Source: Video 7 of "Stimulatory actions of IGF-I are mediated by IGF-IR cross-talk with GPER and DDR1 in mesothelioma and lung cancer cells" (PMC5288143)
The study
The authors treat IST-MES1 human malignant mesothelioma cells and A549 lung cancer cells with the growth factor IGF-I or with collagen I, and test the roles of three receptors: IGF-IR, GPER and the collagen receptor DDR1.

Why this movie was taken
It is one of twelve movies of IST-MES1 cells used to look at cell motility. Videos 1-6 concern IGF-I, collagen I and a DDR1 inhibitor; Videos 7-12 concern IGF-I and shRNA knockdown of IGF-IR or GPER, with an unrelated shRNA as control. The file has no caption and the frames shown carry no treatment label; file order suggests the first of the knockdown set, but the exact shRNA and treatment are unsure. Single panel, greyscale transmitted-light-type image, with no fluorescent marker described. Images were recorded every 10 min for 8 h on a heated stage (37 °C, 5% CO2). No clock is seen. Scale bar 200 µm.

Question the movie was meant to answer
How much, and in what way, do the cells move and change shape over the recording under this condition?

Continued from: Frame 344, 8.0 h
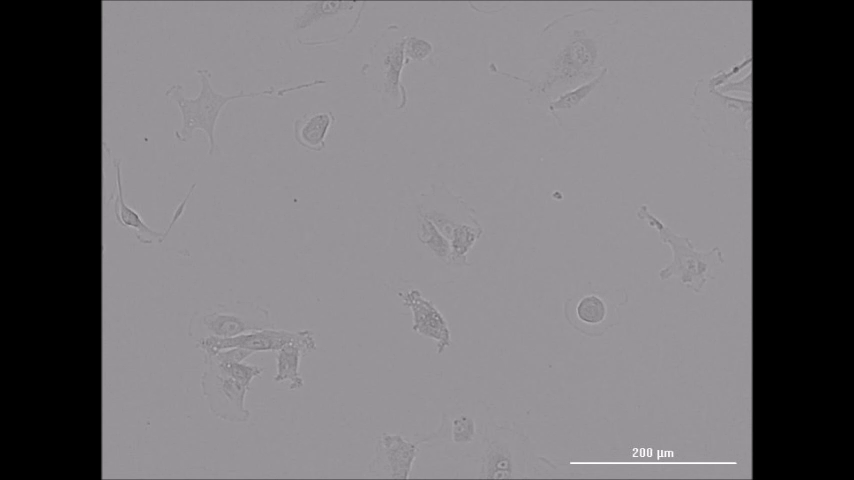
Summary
IST-MES1 cells, as adherent cells generally do, push out actin-driven edges, grip the substrate and contract against that grip; they travel only if advance and rear release stay coordinated. Here, with vehicle and control shRNA, coordination usually failed. The spindle cell shortened from about 130 to 85-90 µm by 4.1 h, dragging in a tethered tip, then changed little in length. The small compact cell rounded by 4.1 h, respread by 4.8 h and later built a smooth lamella. The island's wedge-shaped cell lost its lower hold near 4.9 h and its inner hold between the images at 6.3 and 6.5 h, then partly respread by 7.8 h. The granule-bearing cell at the lower edge drew its sheet into a small body by 4.8 h, and the star-shaped cell flattened in place. The lamella-ringed cell never held a front. The bent-process cell was the exception: it turned, lost its hooked rear arm near 4.0 h and kept advancing. No division was seen. Actomyosin tension and adhesion turnover probably drive these events, but neither was labelled.

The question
The movie answers this for one baseline field. With a shared drift of nearly 20 µm removed, nine other cells followed from 0.0 to 8.0 h moved only about 4-14 µm net, while the bent-process cell moved about 45-50 µm. Shape change was much greater than displacement: 1.2 and 4.1 h show spindle shortening and compact-cell rounding. Six images between 5.8 and 7.2 h exactly repeat earlier ones (5.8 repeats 5.1 h, and 7.2 repeats 6.5 h). Reattachment and second recoil at 6.8-7.2 h are therefore not real events, and with 42 distinct images the true length may be nearer 7 h. The card reads vehicle/shRNA, so this is a control and cannot show effects of IGF-I, IGF-IR or GPER. The next file is the same recording with the same card, so it is no IGF-I partner.

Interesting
1. The compact cell rounds within 10-20 minutes and respreads without dividing, and the wedge-shaped cell lets go twice, at different ends, each time between two successive images. Adhesions may fail abruptly, or contractility may pulse. I am confident of these events, not of their cause or of any regular cycle. Paxillin and myosin imaging, with ROCK or myosin inhibition, would separate these.

2. The bent-process cell moves while its rear arm stays anchored and a newer arm grows from part of its old front. A swelling on the rear arm moved inward and persists to 8.0 h. Slow rear release may limit its speed, and the swelling may be trapped cytoplasm. I am fairly confident of the anchorage, less so of the swelling. Membrane and cytoplasmic labels, plus laser cutting of the arm, would test both.

3. The central group looks like one ragged body at 0.0 h but shows clefts by 3.4 h within a shared-looking lamella. It could be several pressed-together cells partly separating, or one multinucleated cell folding. I favour separate cells, with moderate confidence. Nuclear, membrane and cadherin labels would decide.

